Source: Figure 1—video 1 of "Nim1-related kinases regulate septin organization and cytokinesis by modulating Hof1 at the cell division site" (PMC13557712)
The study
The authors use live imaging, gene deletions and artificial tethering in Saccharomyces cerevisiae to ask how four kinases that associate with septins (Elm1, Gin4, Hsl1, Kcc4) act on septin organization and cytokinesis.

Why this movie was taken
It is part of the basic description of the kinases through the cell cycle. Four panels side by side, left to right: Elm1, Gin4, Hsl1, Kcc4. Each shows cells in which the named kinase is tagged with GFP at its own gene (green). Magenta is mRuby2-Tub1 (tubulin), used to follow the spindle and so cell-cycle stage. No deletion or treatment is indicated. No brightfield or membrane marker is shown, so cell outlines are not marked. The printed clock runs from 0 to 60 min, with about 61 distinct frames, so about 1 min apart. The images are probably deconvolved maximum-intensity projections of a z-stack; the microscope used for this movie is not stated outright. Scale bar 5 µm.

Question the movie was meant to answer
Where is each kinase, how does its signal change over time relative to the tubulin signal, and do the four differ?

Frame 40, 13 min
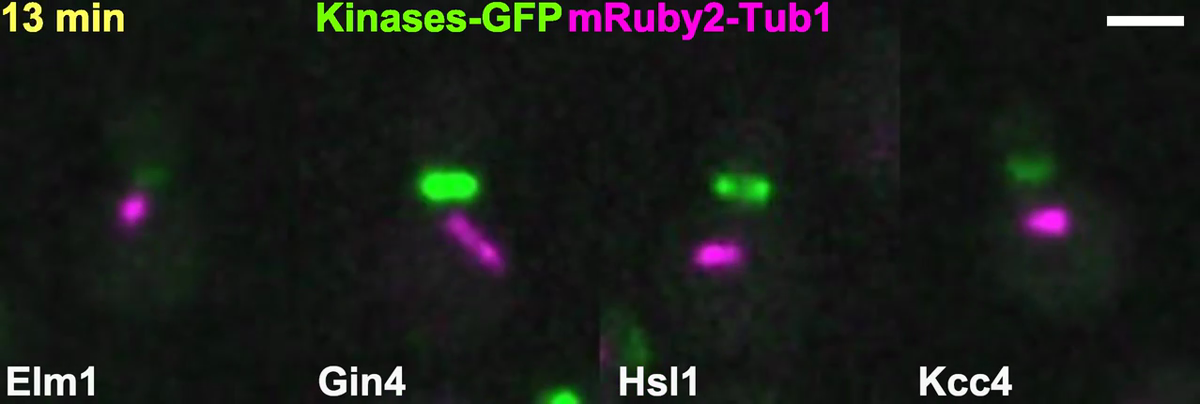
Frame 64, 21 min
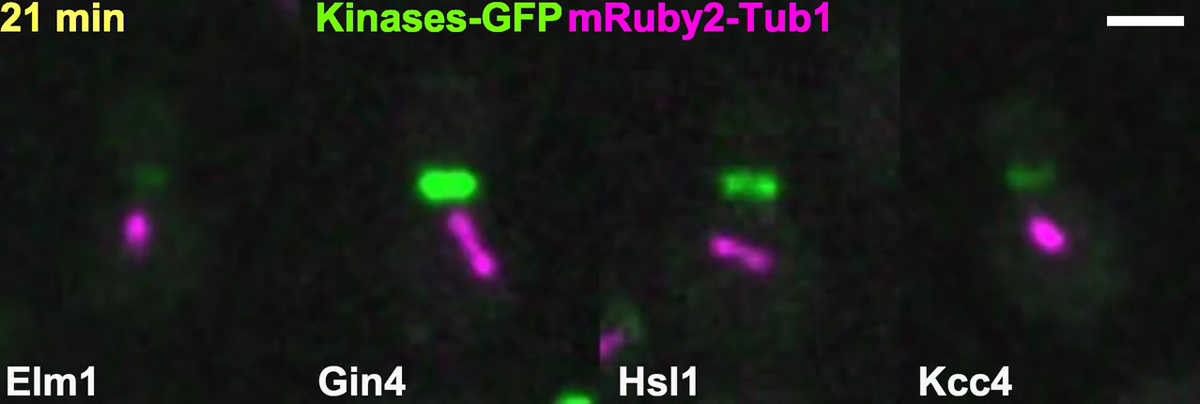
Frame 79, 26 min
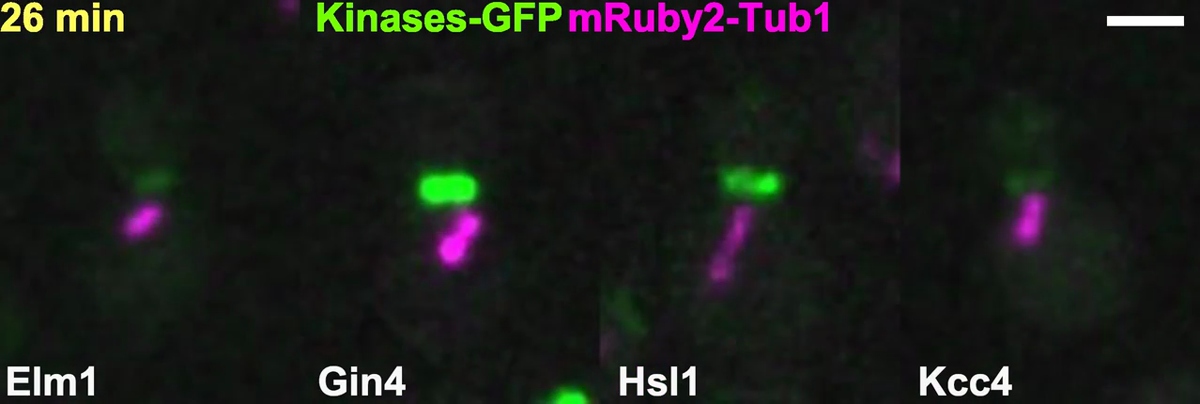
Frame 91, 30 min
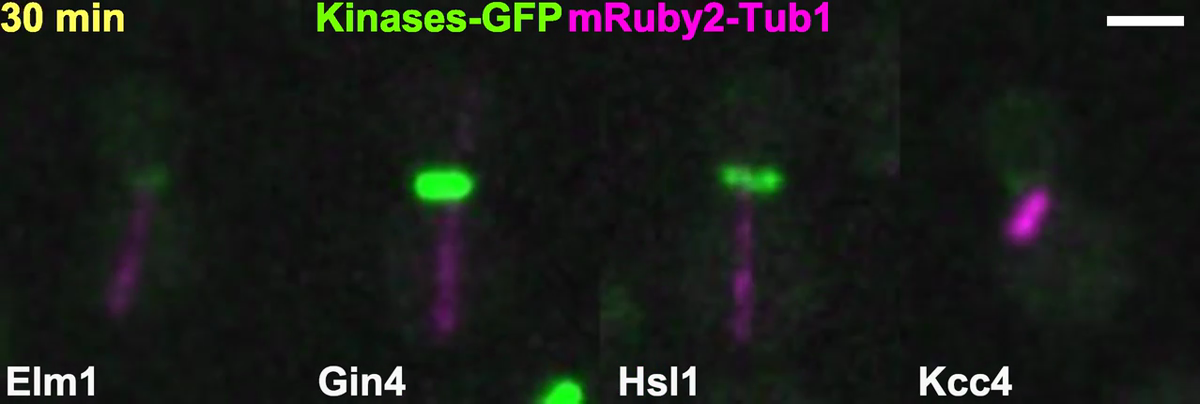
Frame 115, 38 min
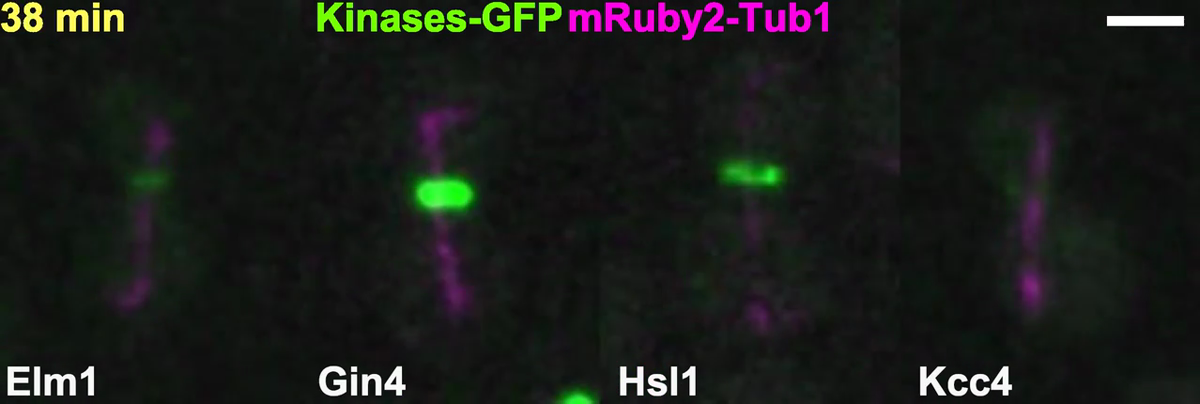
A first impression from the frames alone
Kcc4 drains from the neck before anaphase while the other three kinases stay. Frames: the Kcc4 collar is steady to about 11 min, then falls progressively. Only weak side spots remain at 25-26 min, little is left at 29-30 min while the spindle is still short, and none is visible by about 37 min. Elm1, Gin4 and Hsl1 still mark the neck at 38 min with long spindles. Inference: Kcc4 has its own exit programme (loss of a binding site, phosphorylation, displacement by a paralog such as Gin4, or turnover) that does not need anaphase onset. The background does not predict a separate early exit. Only one cell was followed.

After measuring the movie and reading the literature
One yeast kinase leaves the neck early
In the only yeast cell shown with labelled Kcc4 (1 of 1), this kinase fades from the neck between mother and bud over about 20 minutes and is mostly gone before the spindle elongates, while Elm1 and Hsl1, in one other cell each, stay until late in division.

This rests on one Kcc4 cell. No second Kcc4 cell, no septin marker in that cell and no bleaching control were available, and no figure of the paper could be viewed.

Budding yeast builds a septin collar between mother and bud, and four kinases sit on it. The first reader saw Kcc4 drain away before the spindle elongates while the others stay.

In the pixels this is there, 1 of 1 cell. Neck Kcc4 is level for about 11 min, then falls to 0.63 at 16-20 min, 0.43 at 21-25, 0.23 at 26-30 and 0.15 at 31-35. The spindle is short until 30 min, elongates at 31-32 and breaks near 49-50. About four fifths of the loss therefore precedes elongation; a faint remnant goes in early anaphase. One Elm1 and one Hsl1 cell keep about 80-97% to 40 min and reach half at 42-43 min. One Gin4 cell holds signal to about 44 min but is saturated, so its level is not comparable.

The result survives changes of display gamma (half-loss 16-23 min), and dividing by the cell's own cytoplasm still leaves only 0.27 at 26-30 min. Kcc4 falls about ten times faster than Elm1, which is dimmer. Septin persists in the one wild-type Cdc3 cell I measured until about spindle breakage.

Several results cut the other way. Kcc4 cytoplasm fades too, Elm1 is noisy with a biased baseline, and in the one kcc4-deletion cell septin begins to fall while the spindle is still long. Above all, the paper's text, from 22 cells, puts the Kcc4 fall at 4-6 min before ring splitting.

Its Methods may reconcile the two: only -20 to +20 min were analysed, with min-max normalisation. If splitting accompanies spindle breakage, that window opens when this cell has lost about 80%. That is inference; the alternative is an atypical cell.

Cause is untested. Signal elsewhere in the cell does not rise as Kcc4 leaves, unlike when Gin4 leaves, a weak hint of net loss. Phosphorylation or displacement by Gin4 has no evidence here.

The nearest work I opened is the source text, plus PMC3343086, whose Fig. S7 scores neck Kcc4 in a synchronized culture (graph not seen). What may be new is the earlier timing against the spindle. I rate it real in this cell and modest. The next step is to extend the authors' Kcc4-GFP Cdc3-mCherry traces back beyond -20 min without min-max scaling.

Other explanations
1. Bleaching. Against: initial plateau; Elm1 and Hsl1 fall little; correcting by the same cell's cytoplasm still leaves 0.27 at 26-30 min. For: exposure may differ between panels, and cytoplasm fades. 0.07.
2. Focus drift or neck tilt. Against: narrow band, cell body and spindle stay visible, no recovery. For: no z data. 0.05.
3. Septin loss in this cell. Against: Cdc3 persists in 1 wild-type cell, and this cell finishes elongation and breakage. For: not measured in the same cell. 0.05.
4. Atypical cell or tag effect. Cannot be excluded with n = 1; the published timing speaks for it. kcc4-deletion cells look normal in the paper, so normal division does not exclude it. 0.35 as the reason the movie differs from the text; this overlaps with a real loss in this cell.
5. Display scaling. Gamma moves half-loss only between 16 and 23 min. 0.02.
6. Tubulin colour or compression bleed. Visible as ringing in green but small and local. 0.01.

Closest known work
Nearest opened: PMC13557712 (source, text read, figures not seen). Same: sequential exit, Kcc4 low and falling before Gin4 and Hsl1. Differs: minutes before ring splitting, not before anaphase. Left as new: the earlier timing against the spindle, in 1 cell.
PMC3343086 (opened): states that Kcc4 localizes to the neck in a cell-cycle- and septin-dependent way (citing Barral 1999); its Fig. S7 scores neck Kcc4-eGFP against budding and nuclear division in a synchronized culture. Graph not seen; it may already show early departure.
PMC4752459 (opened): stage-specific septin partners; Gin4 at both stages, Hsl1 with the stable collar; Kcc4 not matched in the passages.
PMC5088441 (opened) and PMC11433133 (opened): reviews; no Kcc4 exit time in the passages found.
PMC8656427, PMC12591035 (opened): no match for Kcc4.
Barral 1999, Okuzaki and Nojima 2001, Okuzaki 2003, Marquardt 2020 and 2024: not read; may describe this.

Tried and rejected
First neck measure with panel-wide background left a cytoplasm floor; replaced by a local annulus. Automatic spindle lengths fragment long spindles; onset and breakage were checked on the montage. Gin4 constancy rejected because of saturation. Gamma and bleaching as sole causes tested and rejected. Hsl1 omitted from mass balance because of a neighbour cell. Searches found no paper stating pre-anaphase Kcc4 exit.

